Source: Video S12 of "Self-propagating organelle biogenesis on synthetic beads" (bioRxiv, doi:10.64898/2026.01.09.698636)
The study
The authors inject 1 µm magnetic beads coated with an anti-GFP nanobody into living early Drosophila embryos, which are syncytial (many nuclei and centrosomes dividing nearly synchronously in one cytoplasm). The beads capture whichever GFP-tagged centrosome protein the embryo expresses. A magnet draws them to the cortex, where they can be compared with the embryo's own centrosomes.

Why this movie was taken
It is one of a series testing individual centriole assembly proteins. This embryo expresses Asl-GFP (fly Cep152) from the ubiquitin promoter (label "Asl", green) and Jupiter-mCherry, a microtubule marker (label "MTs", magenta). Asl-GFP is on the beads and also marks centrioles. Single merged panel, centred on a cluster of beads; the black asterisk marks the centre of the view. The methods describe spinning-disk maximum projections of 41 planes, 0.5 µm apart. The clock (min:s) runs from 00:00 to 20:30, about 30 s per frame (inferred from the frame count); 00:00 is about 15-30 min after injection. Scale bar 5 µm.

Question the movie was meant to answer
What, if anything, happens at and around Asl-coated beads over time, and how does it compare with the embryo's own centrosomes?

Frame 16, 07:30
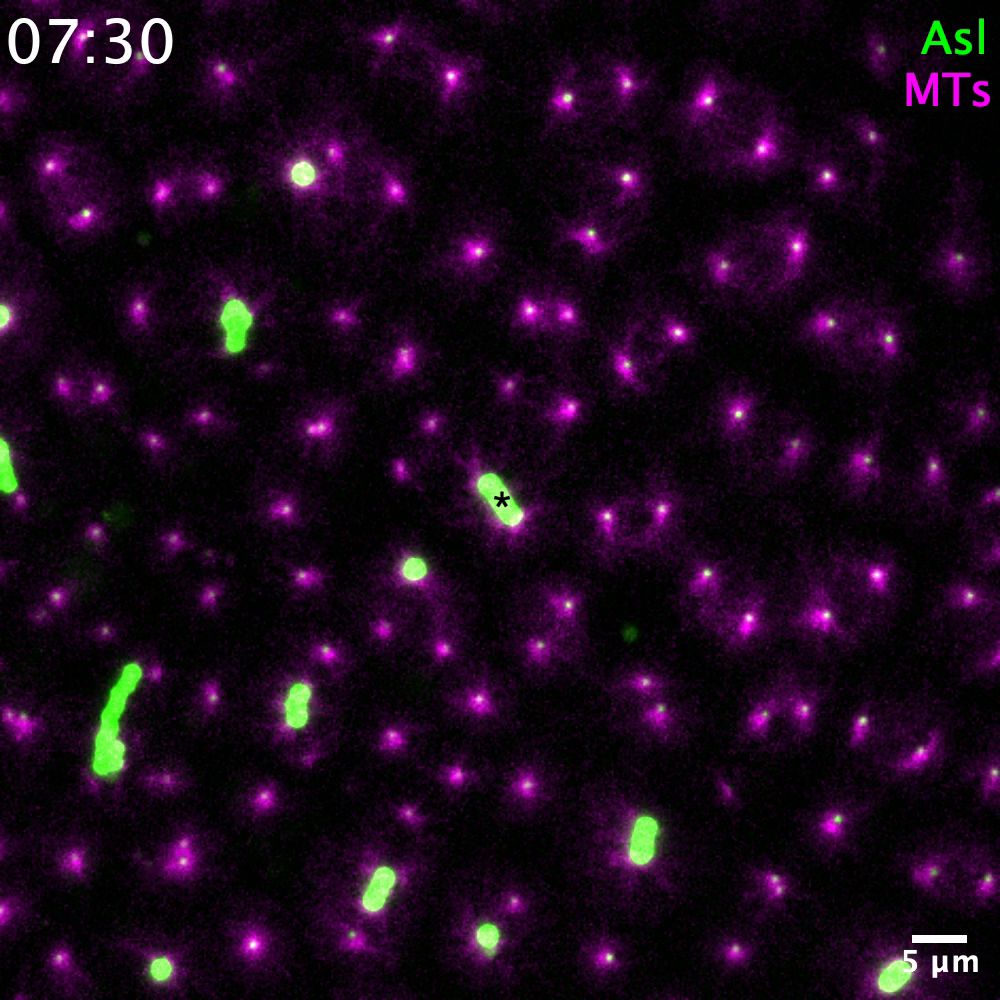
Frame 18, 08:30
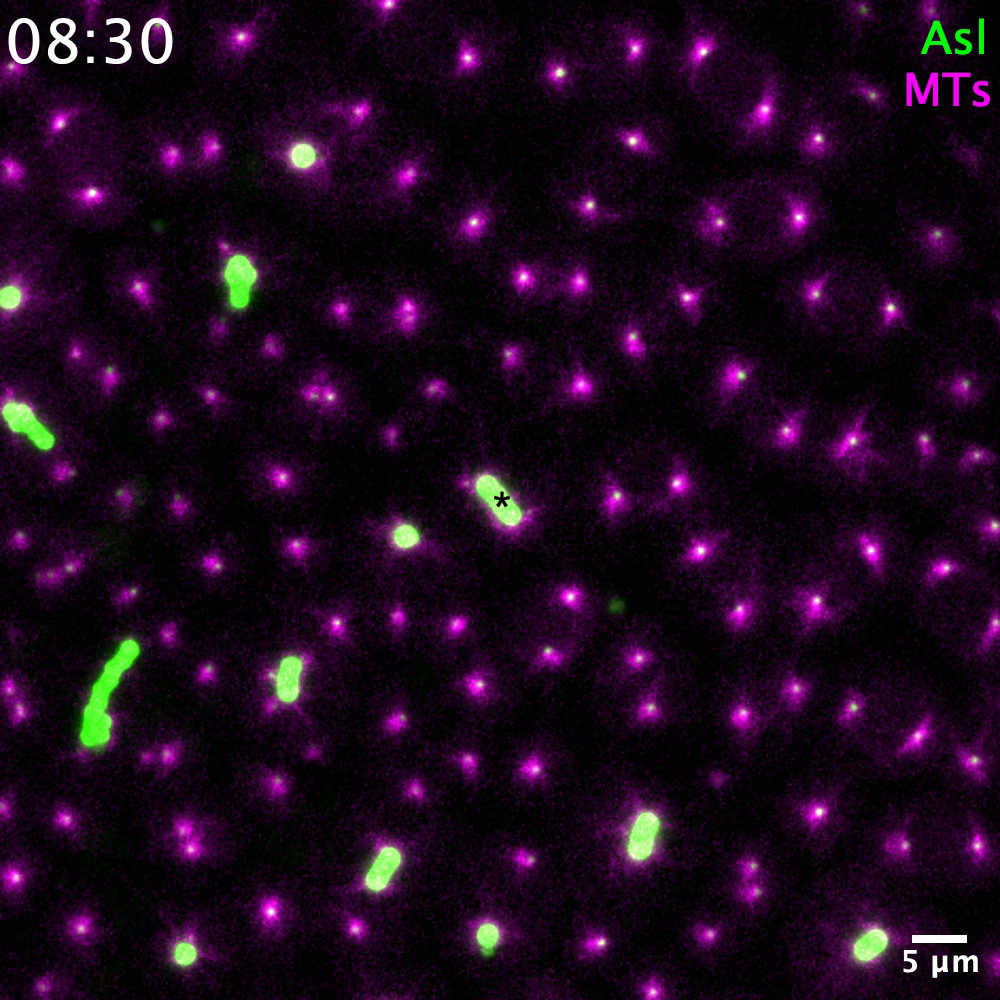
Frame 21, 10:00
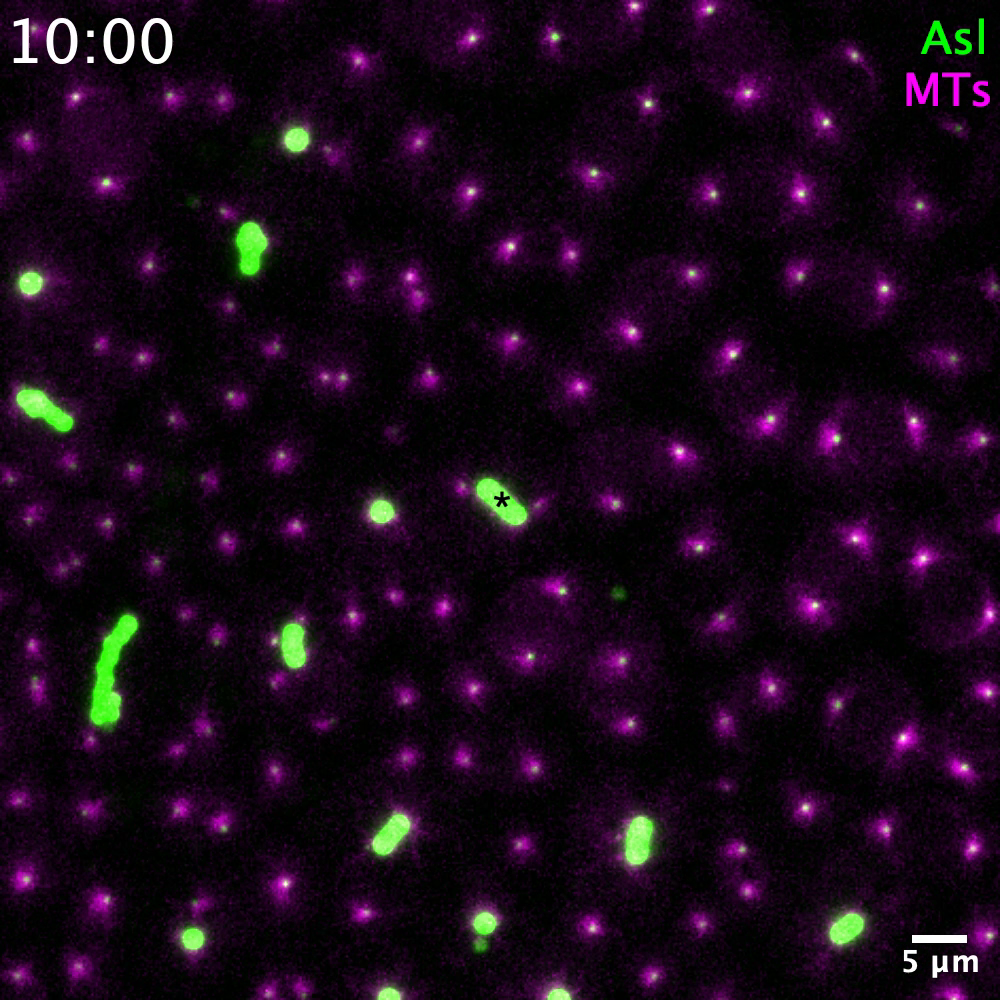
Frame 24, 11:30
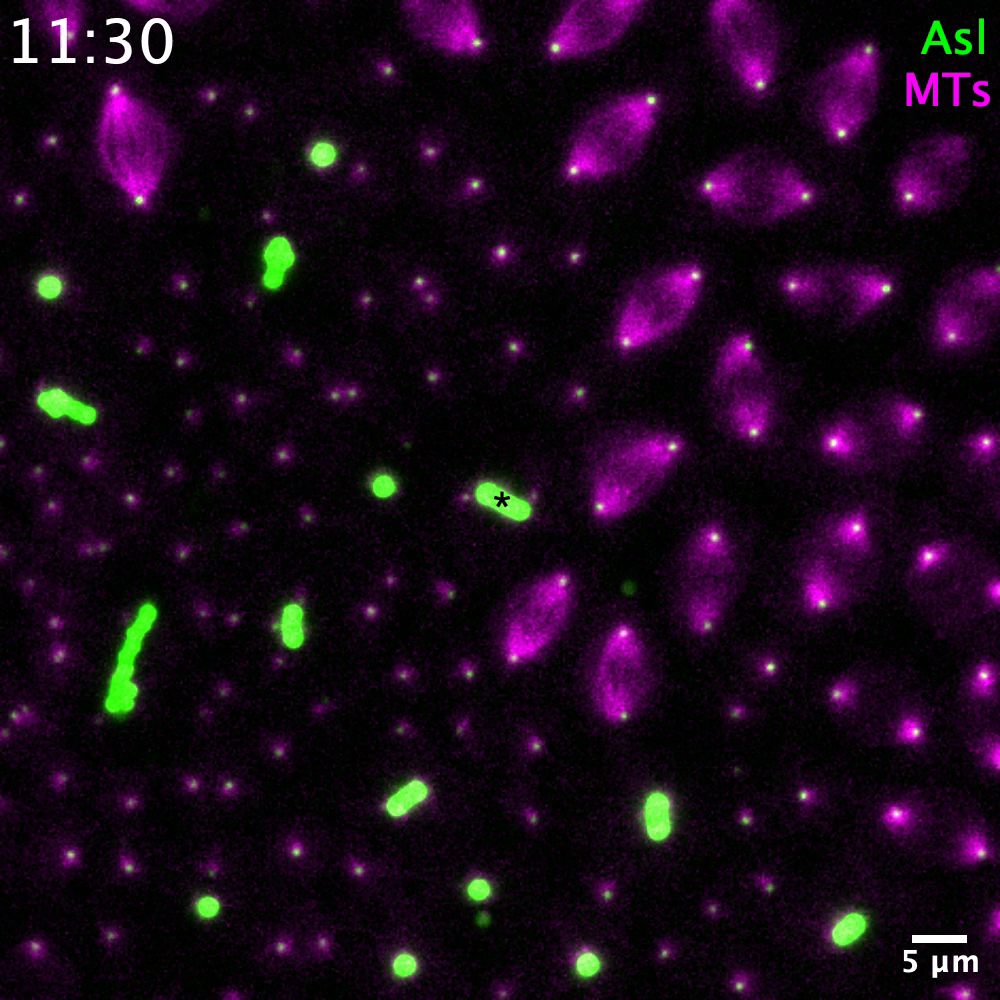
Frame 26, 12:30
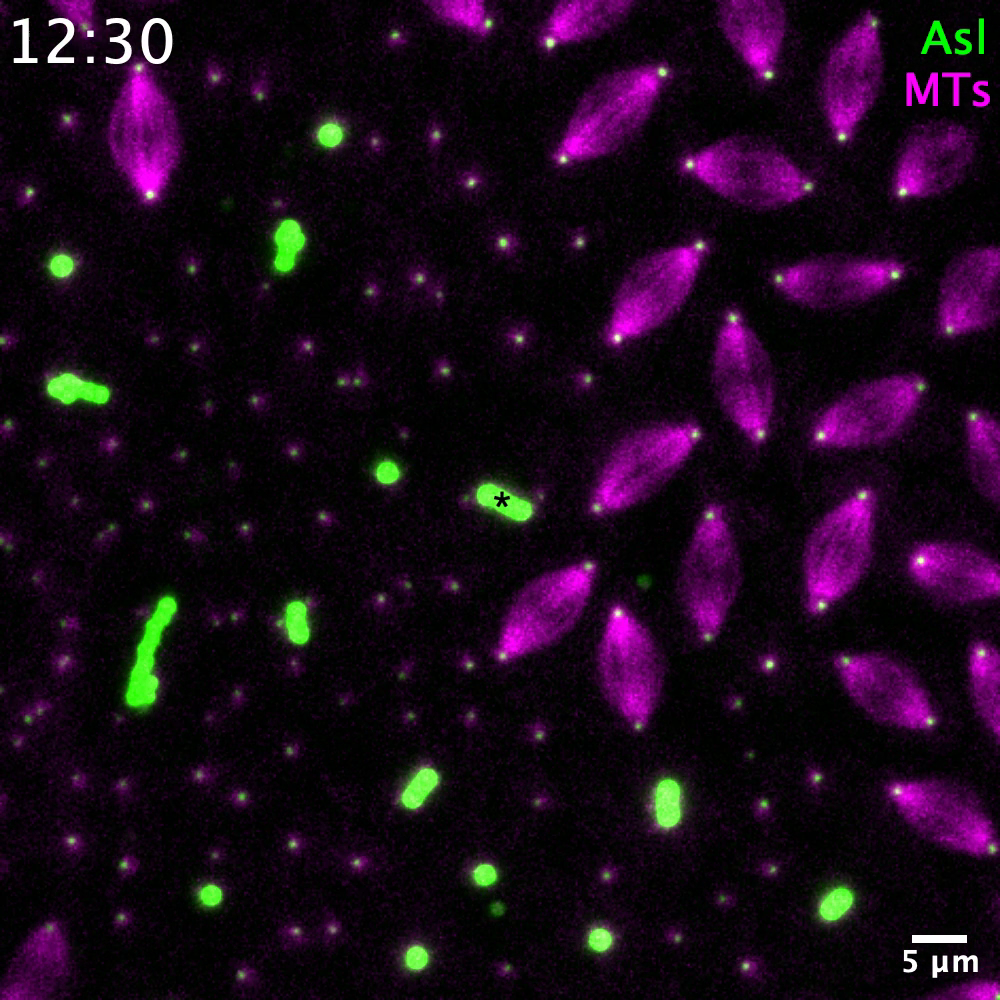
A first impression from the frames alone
Asl beads repeatedly form discrete Asl foci, hold them through mitosis and release them at mitotic exit. Frames: the central chain outline is smooth at 07:30, bulges at 08:00 and carries an Asl point with microtubules at each end by 08:30. No aster is seen approaching. The points stay within about 1-2 µm through mitosis and leave at 14:30-17:30 as nuclear Asl dots double. Fresh points follow on the same chain by 17:30. Knowledge: daughter centrioles form in interphase, stay engaged through mitosis and disengage at exit. Inference: a bead with no centriole beneath its coat can act like a mother centriole over successive rounds. A centriole hidden in the bright coat is not excluded.

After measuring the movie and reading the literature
Protein-coated beads bud centrosome-like particles repeatedly
On two bead chains coated with the centriole protein Asl, small Asl and microtubule points appeared beside the beads in successive cycles and most moved off around or after the end of mitosis; the paper already reports such budding, and at least one point left in interphase instead.

A centriole normally gives rise to one daughter per cycle. The first reader saw Asl-coated beads doing something similar: points of Asl with microtubules appear in interphase, stay through mitosis and leave at exit.

The tests that would settle the mechanism are missing from this movie: a cartwheel marker with Asl at fast 3D sampling, Plk4 loss in the same embryo, and electron microscopy. What follows is about positions of Asl points on two chains; the other beads were not followed.

Much of the description holds. On the central chain no lateral point is seen at 07:00-07:30; one appears at 08:00 and another at 08:30. They remain about 0.5-1.5 µm away through mitosis. The right one moves from 1.2 to about 4 µm between 14:00 and 15:00; the left drifts out until about 17:00. An earlier round shows three points beside the same chain that leave from about 05:00, and one on the short chain. Altogether 6 of 6 mitotic points with a listed outcome moved away from anaphase or later.

The strict rule fails in places. Of two clear fresh points in the last interphase, one goes from 1.2 to 3.7 µm between 18:00 and 20:30, before any mitosis. Others stand 1-2 µm off before exit, and the bright lateral point on the short chain is still attached at 15:00. A count around all beads showed no clean cycle, though that measure was confounded. Beads are saturated in green, so anything in or under the coat is invisible.

The source paper already explains the behaviour. Its legend says this cluster generates centrosome-like particles. It shows particles separating from beads after mitosis, Plk4 and Sas-6 dots as birth sites, and loss of particles when Asl cannot bind Plk4. It scores beads across two cycles, draws the bead beside the mother centriole and assigns timing to permissive S-phase and non-permissive M-phase. Another movie shows Asl points leaving in two bursts.

The reader's detailed analogy is undecided. A native daughter has no Asl until it separates, whereas these points carry Asl and asters beside the bead. They may be particles that have matured and linger. High Asl expression could equally disturb the normal order.

What remains beyond the paper is a dwell-time description of a few points on two chains in one embryo. I rate the finding as essentially reported, with a small loose end.

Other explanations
(1) Reader's version: daughters form in interphase, stay engaged, disengage at exit. About 35%. For: 6 of 6 followed mitotic points left from anaphase or later; round-1 points appeared on a bare rim. Against: they are already Asl- and microtubule-positive, some stand 1-2 µm off before exit, 1 leaves in interphase. Direct engagement untested. This and the converted-particle reading are two sub-versions of the CLiP explanation.
(2) Passing particles captured, or brought up from beneath the bead. About 10% as main cause. For: 30 s projections, many free particles, points that wander. Against: gradual emergence at the edge; dependence on the Asl-Plk4 region in the paper.
(3) An endogenous centriole trapped in the coat. About 5%. For: coat is saturated. Against: several Plk4/Sas-6 dots per chain, Plk4-binding dependence.
(4) Imaging artefact. Under 3% for the main points, which travel several µm with asters; outline hits do exist in my detector.

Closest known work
Nearest: source preprint 10.64898/2026.01.09.698636 (opened): same beads, budding, synchrony, Plk4 dependence. Left as new: only a dwell/release description of a few Asl points.
PMC4046630 (opened): native daughters acquire Asl only around separation at the end of mitosis; real mothers, not beads.
PMC1885955 (opened): overexpressed Sas-6, Sas-4 or Sak gives de novo centriole-like structures in unfertilised eggs; no seeding surface.
PMC10659181 (abstract only): Turing model of PLK4 symmetry breaking. PMC7327525 (abstract only): Plk4 oscillation times centriole growth.

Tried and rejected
Counting Asl points in shells around all beads gave no clean cycle; this result went against a field-wide claim. It was confounded by outline hits, a varying bead count and the asterisk, so I followed two chains and claim nothing for the rest. Short-chain listings after about 12:30 were truncated; the plot has distances without identities. Whether released points split in two was unsettled: the right one looks single to 20:30, the left may gain a dim partner. Near-bead points were dimmer than nuclear centrosomes, which does not discriminate between the readings.

